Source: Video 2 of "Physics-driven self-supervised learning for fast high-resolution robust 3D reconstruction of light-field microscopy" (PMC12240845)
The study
The authors developed SeReNet, a neural network that reconstructs 3D volumes from scanning light-field microscope images, and compare it with other reconstruction methods on simulated data and living samples.

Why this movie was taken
It is one of the tests on living organisms. Dictyostelium discoideum amoebas (AX2 strain) overexpress myr-GFP, which labels membranes (green; the meaning of the yellow-white tones is not stated, probably brighter signal). They sit on a poly-lysine-coated glass-bottom dish at about 22 °C and were filmed with a 63x/1.4 NA oil objective. The microscope combines 3 × 3 scanned exposures per image, so movement during scanning can create artificial patterns. Panels labelled "Center view" show a single viewing angle before reconstruction; those labelled "SeReNet" show the reconstruction. In the tracking section, coloured lines are cell paths, coded by time from 0 to 1,260 s (blue to red). Playback speed differs between sections (×316, ×126), and the clock may restart. Scale bar 20 µm in the opening view.

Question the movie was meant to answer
How do the cells and their extracellular vesicles behave over time, and how does their appearance differ between reconstruction methods?

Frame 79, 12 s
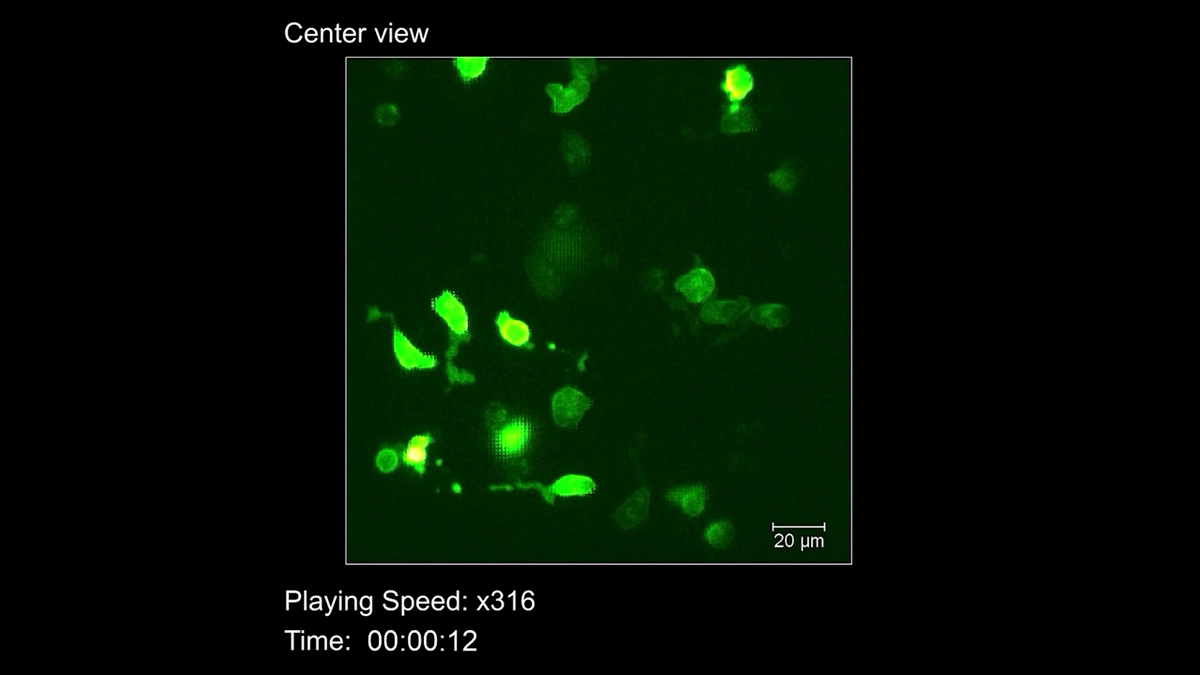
These are Dictyostelium amoebas, single cells that crawl by pushing out actin-driven pseudopods at the front while myosin II contracts and detaches the rear. The myristoyl group anchors GFP in the plasma membrane and some internal membranes, so myr-GFP outlines cell bodies and also any membrane they shed. In other work, strongly adhering cells that crawl away draw their rear membrane into thin retraction fibres, which can break up or swell into vesicles. The movie can test whether that happens here, and whether such small structures can be followed in 3D.

At 12 s, the population is sparse and mixed. Several cells, about 10 to 20 µm long, are elongated and probably polarised. One in the lower field carries a thin, irregular strand from one end, in line with small bright bodies lying apart from it, and another bright cell has a similar row of dots beside it. These look like retraction fibres and released vesicles, although one frame cannot show that these cells made them. Other cells are rounded with a membrane rim, so probably less polarised. Brightness varies widely, probably reflecting unequal myr-GFP expression, with focus depth contributing; the dotted grids around some cells are scanning or defocus artefacts, not membrane ruffles.

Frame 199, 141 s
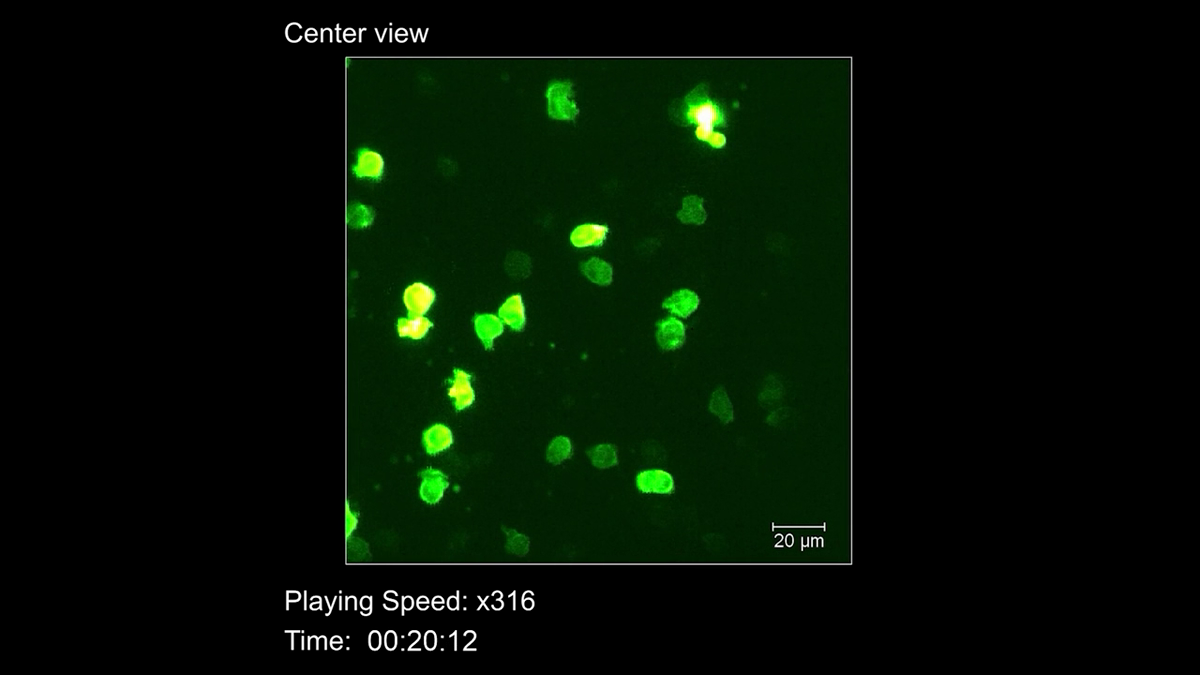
The amoebas' shed membrane now has a traceable origin. At 0:12 the lower-field cell still trails its strand; by 1:26 a row of separate dots has replaced it, in line with a cell about 33 µm further along. That cell is probably the same one, so it crawled at roughly 27 µm/min, about twice the 14 µm/min measured for AX2 elsewhere (PMC7377449). Its retraction fibre probably broke into vesicles as the rear pulled free. The cell then meets others and cannot be followed with certainty.

The dots do not travel with the cells. One near the middle of the field holds its place for 20 minutes, so it is probably stuck to the poly-lysine. Many others fade or vanish, perhaps by bleaching, detachment or uptake by cells. At 2:55 the movie pauses and marks the combs and grids on two cells as scanning artefacts, so these are not protrusions.

By 20 minutes most cells are compact, with short, ragged projections and no long tails, and their outlines shift less between images. One bright pair stays together from about 7 minutes, so motility there is low. Stronger adhesion, light stress or weaker polarity could each explain the slowing; contact alone does not show cell–cell adhesion or division.

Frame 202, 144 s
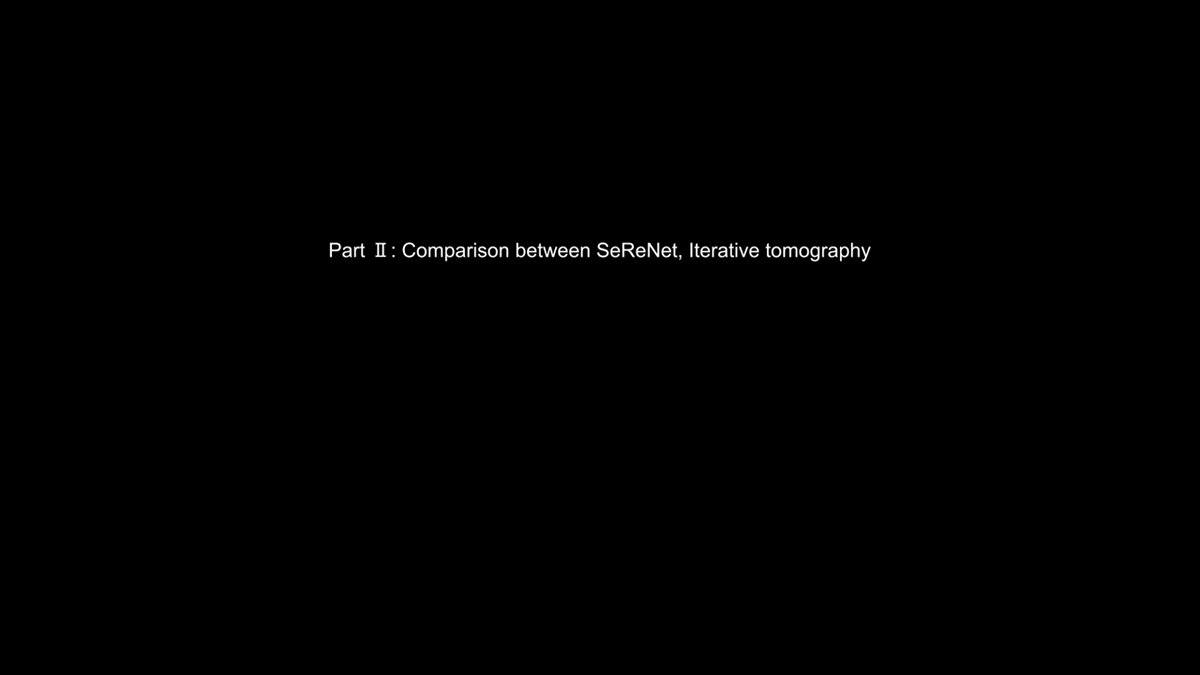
The amoebas cannot be followed across this interval, because a title card replaces them and opens a comparison of SeReNet with iterative tomography. Their disappearance is an edit, not detachment or death. The last view, at 20 min 12 s on the movie's clock, still showed compact cells, some touching, with two faint dots lying free between them, so nothing here adds to or weakens the idea that shed membrane stays stuck to the dish.

One earlier reading needs more caution: the short, ragged projections at 20 minutes may be real filopodia or retracting membrane, but cell movement during the 3 × 3 scan could also fray an edge. The comparison bears on this. Fine protrusions and vesicles that both reconstructions place at the same position and depth, and that persist over time, are more likely to be real membrane, while those seen with only one method would remain doubtful.

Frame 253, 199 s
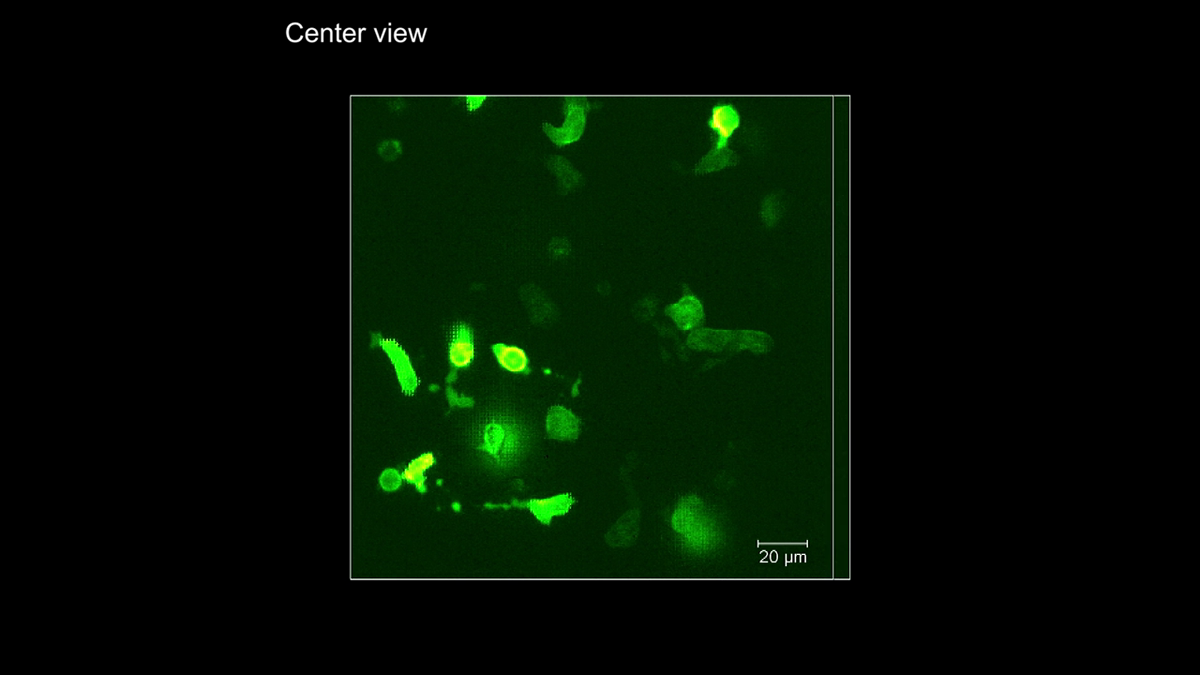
The amoebas have not re-elongated after compacting. The tailed cell, its dots and its neighbours match the opening arrangement, so this is probably a replay from early in the recording, seen from one angle before reconstruction.

This view supports the retraction-fibre idea. The tailed cell tapers into a strand roughly 20 µm long that already swells into beads, with separate dots in line for about another 20 µm. That sequence fits a stretched membrane tube thinning, beading and breaking as the cell pulls away. Comb-like teeth sit on the edge opposite the tail, as expected if that end moved during the 3 × 3 scan, so it is probably the advancing front. A second bright cell has a spaced row of dots ending in an irregular fragment, perhaps another shed trail.

The teeth make the earlier worry about ragged projections stronger: frayed edges on moving cells need not be filopodia.

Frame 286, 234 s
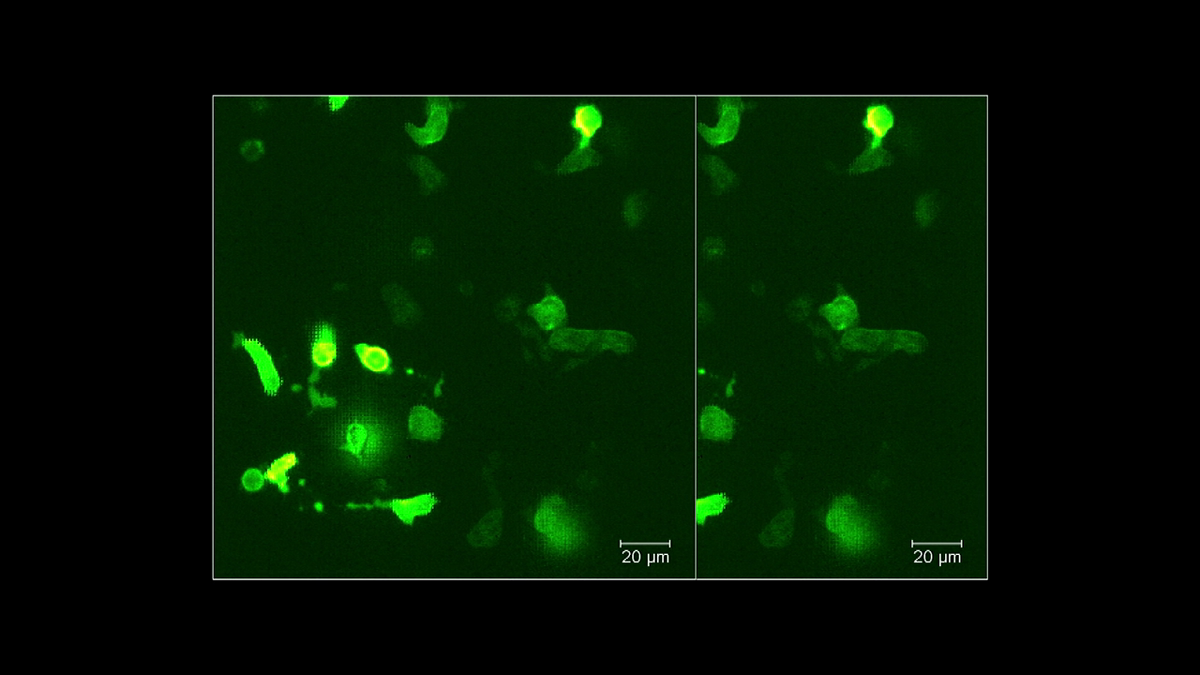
The amoebas are held at a single moment here: no cell moves, no bead on the tailed cell's strand shifts, and the cells in the widening second panel are the same ones shown again, not new arrivals or daughters. This interval therefore says nothing about the rate of crawling or vesicle release.

The still does hint at which cells were moving. The elongated cell at the field's edge has comb-like teeth at both ends, as expected if its front advanced and its rear retracted during the 3 × 3 scan. The teeth therefore report motion but not its direction, so my earlier use of them to identify the tailed cell's front was too strong; its trailing strand is the better evidence. The neighbouring oval cell and the small round cell have smooth membrane rims, so they were probably nearly stationary. The detached dots also look compact, which fits shed membrane stuck to the dish.

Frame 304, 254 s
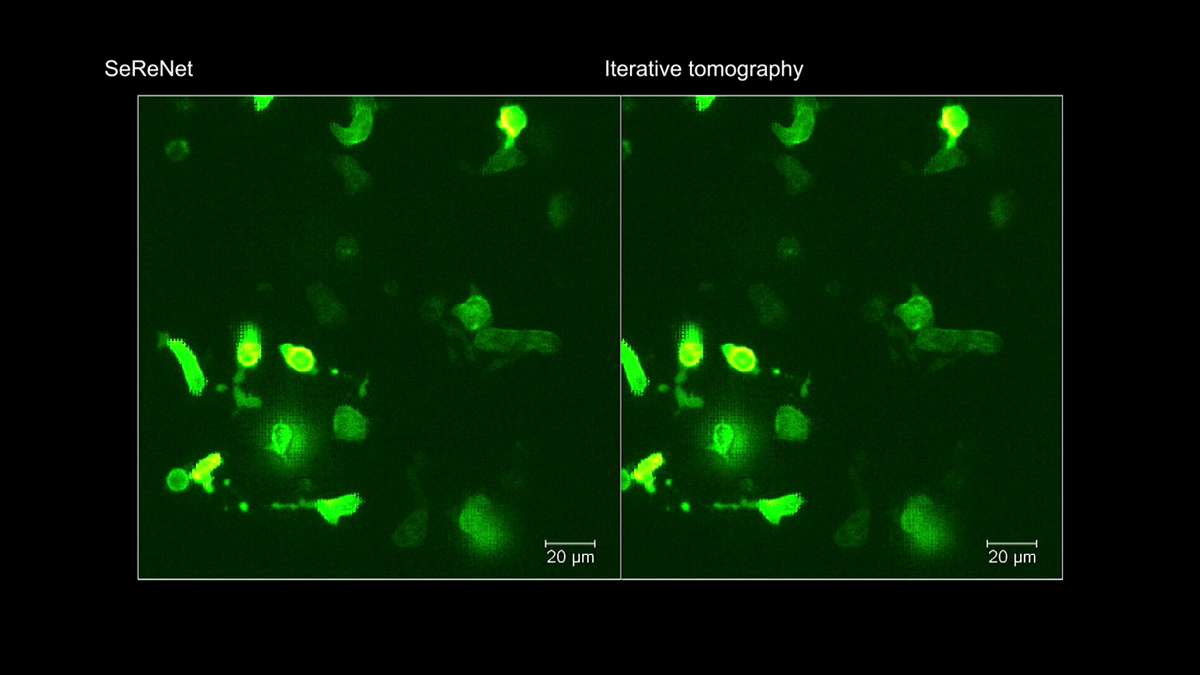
The amoebas are still held at the same instant. No cell changes shape, no bead shifts along the tailed cell's strand, and no detached dot appears or vanishes, so the interval adds nothing about crawling or shedding.

The two named panels cannot yet test which fine structures are real membrane. They show the same cells with the same comb-like teeth and the same blurred halo around the out-of-focus cell, so both probably still hold copies of the unreconstructed view. Their agreement on the beads is therefore not independent evidence.

The still does offer one hint about polarity. The bright oval cell bulges into a dimmer, blunt cap at one end, while its row of dots starts near the opposite end. The cap could be a pseudopod at the front and the dots membrane left by the rear, but that needs motion to confirm, and its smooth rim suggests it was moving little at this instant.

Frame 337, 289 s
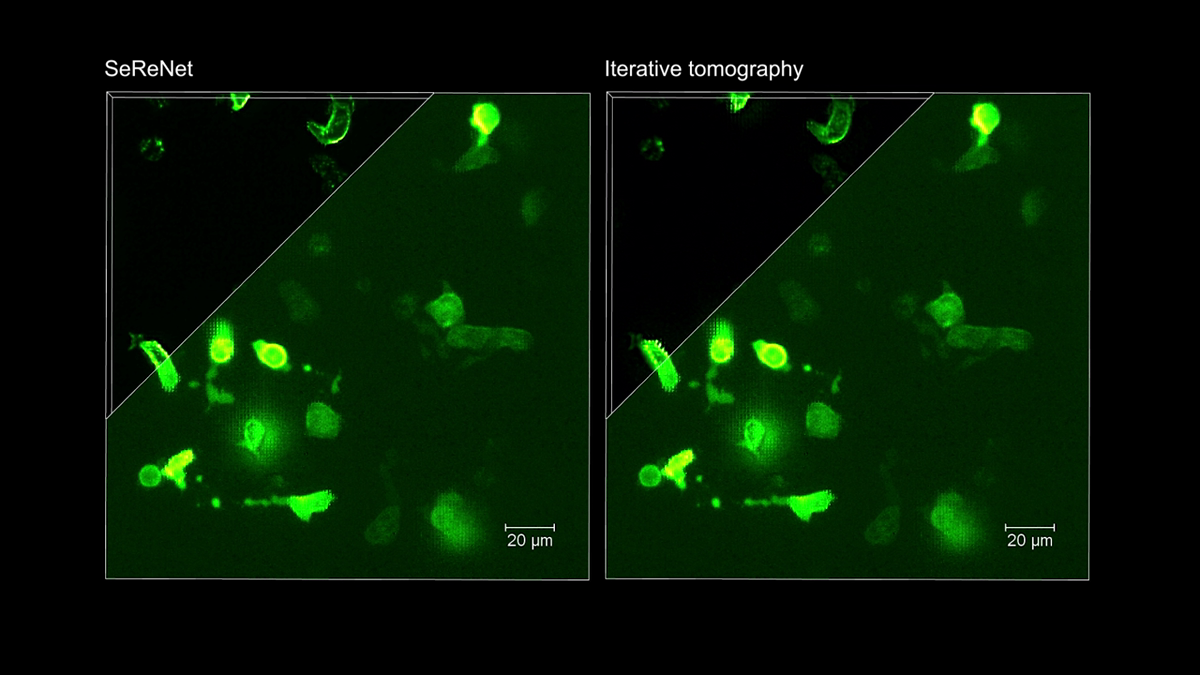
The amoebas are still held at one instant, but reconstruction now separates surface from interior in the first few. The curved cell, hazy and filled before, resolves into a membrane rim around a darker interior with faint internal signal. That is expected if myr-GFP sits mainly in the plasma membrane and partly on internal membranes. The small round cell becomes a ring of bright spots in both panels, perhaps membrane patches or vesicles near its cortex, though both methods share the same raw data.

The elongated cell at the field's edge gives the clearest test: its end keeps comb-like teeth in iterative tomography but is largely smooth in SeReNet. This supports motion during the 3 × 3 scan rather than filopodia, and confirms that this cell was crawling or reshaping. A small ragged fragment beside that end survives in both, so it could be shed membrane or a thin protrusion. The tailed cell's beads remain unreconstructed, so vesicle release is still untested here.

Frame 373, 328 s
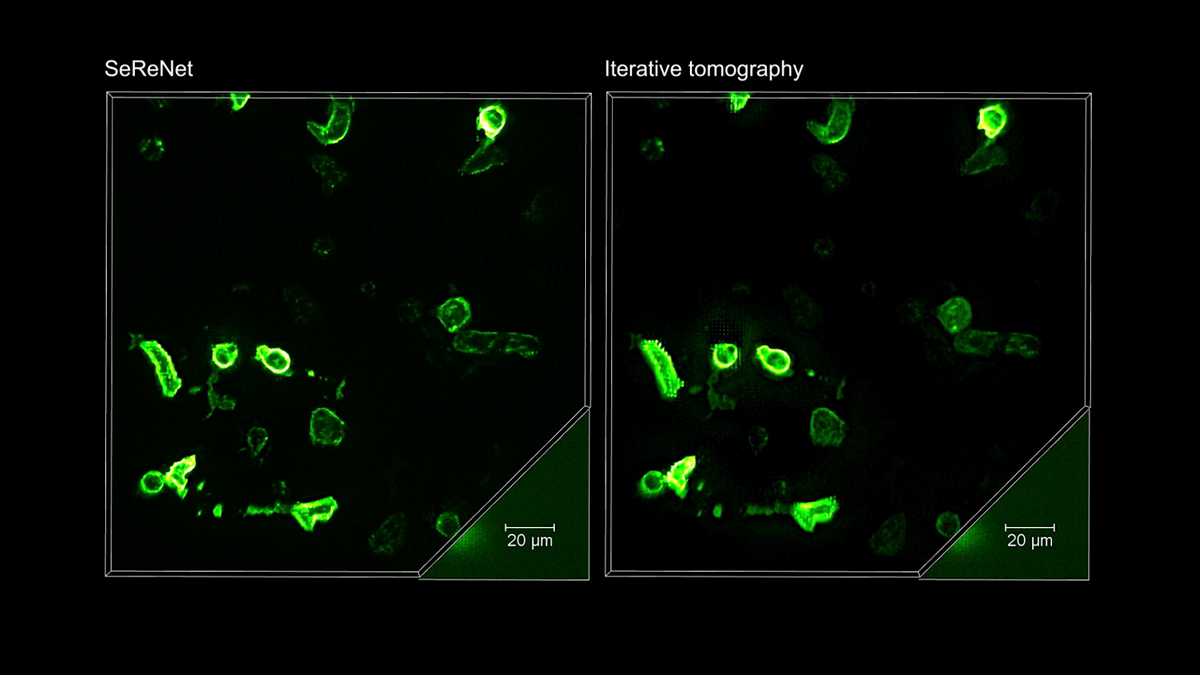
The amoebas are still held at one instant, but the tailed cell's shed membrane now passes the comparison set earlier. Both methods place its beaded strand, and the separate dots in line beyond it, at the same positions. They share raw data and depth is not visible here, but the beads are unlikely to come from one algorithm. SeReNet also resolves this cell into a rim with a broad, angular end opposite the strand, consistent with a spreading front and a trailing rear.

The bright oval cell's cap has its own membrane outline continuous with the cell body, so it is a real protrusion. A still cannot tell an actin-filled pseudopod from a pressure-driven bleb. Its spaced dots and ragged fragment also survive in both panels, probably as shed membrane.

The haloed cell in the middle of the group shrinks to a small, faint ring, so defocus explains more of the earlier size and brightness differences than I allowed; myr-GFP expression may vary less.

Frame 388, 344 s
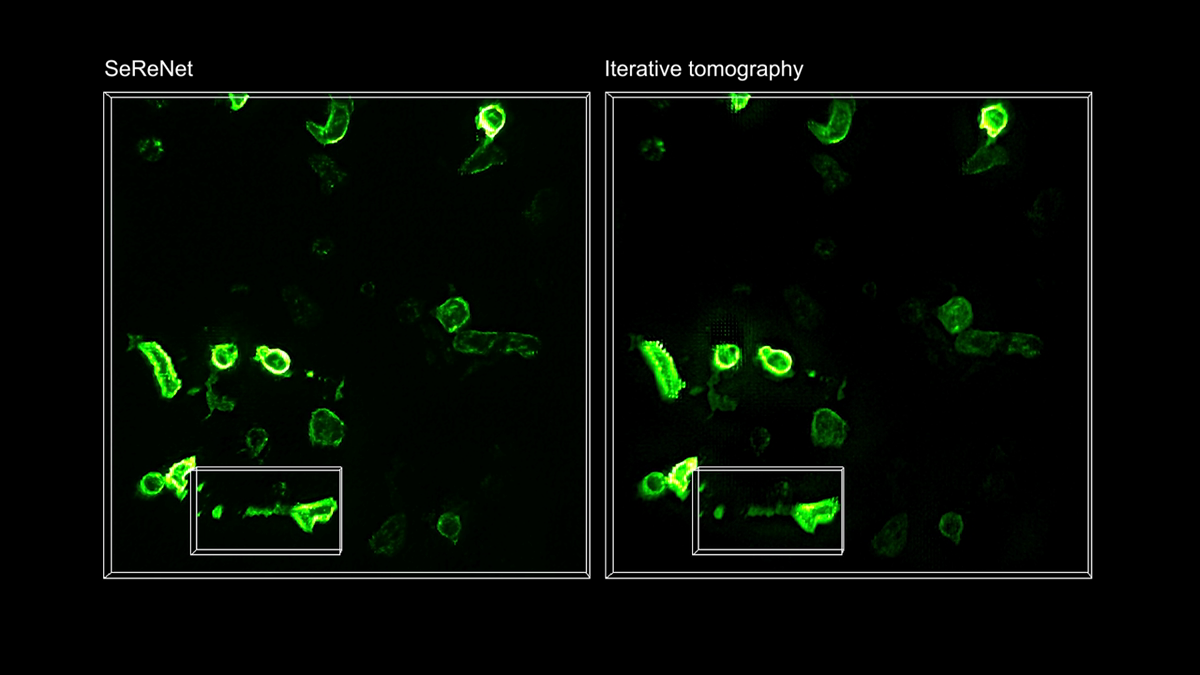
The amoebas are still held at one instant, so no crawling, shedding or shape change can be read from this interval. The one cell newly uncovered by the reconstruction lies in the lower corner, where a broad blur in the raw view becomes a thin membrane ring drawn to a short point at one end. Both methods show the point, so it is probably real: perhaps a small rear tail or a protrusion, which only motion could separate. Like the haloed cell before it, this cell looked large mainly because it was out of focus.

The tailed cell, its beaded strand and the detached dots in line with it are now boxed together, presumably for a closer view. That is the right place to test the shedding idea. If the strand is a retraction fibre breaking up, the beads should stay put and separate while the cell body moves away; if they travel with the cell, it is more likely an attached protrusion.

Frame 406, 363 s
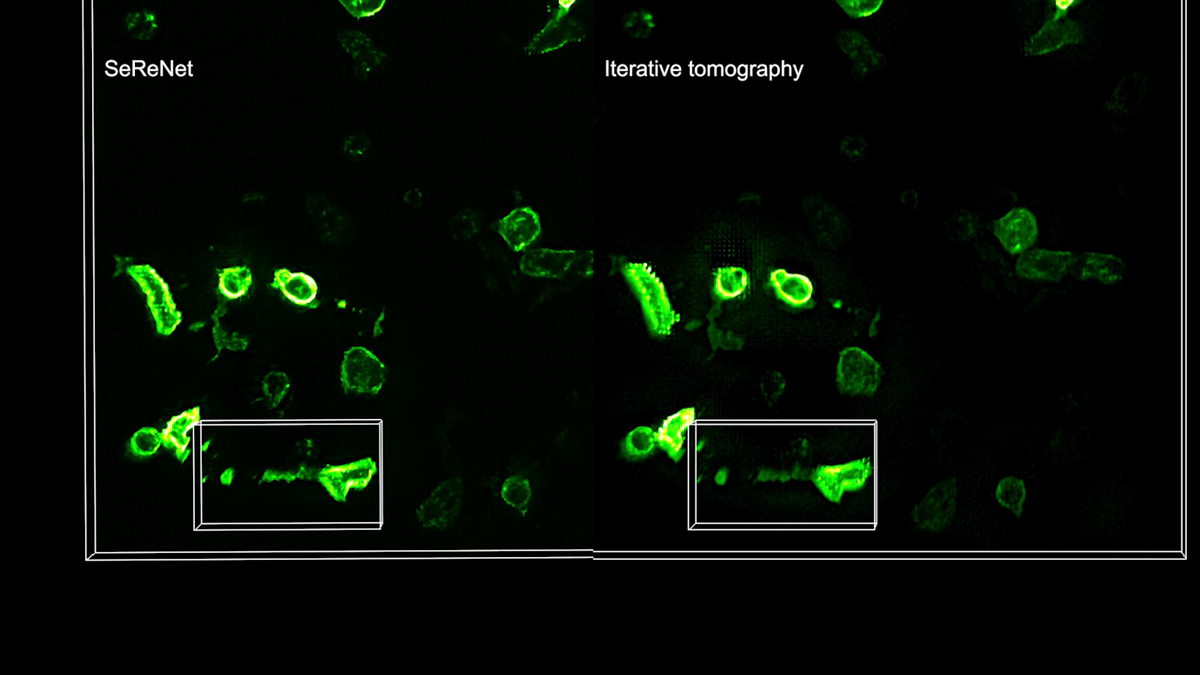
The amoebas are still held at one instant. The view only enlarges and tilts slightly toward the boxed cell, so no cell crawls, no bead separates from the strand, and the shedding idea stays untested.

The closer view does raise a question about who made the trail. The tailed cell's strand points along the row of beads, but the farthest small dots lie right beside the bright angular cell at the other end. The nearer beads probably come from the tailed cell, since they continue its strand, while the last ones could have come from either cell. I therefore treated the whole row too readily as one cell's trail.

A faint, ragged membrane patch also hangs below the small bright round cell in both reconstructions. It could be a thin, flattened protrusion or membrane left on the dish. If it is left-behind membrane, it should stay put when the cell moves.

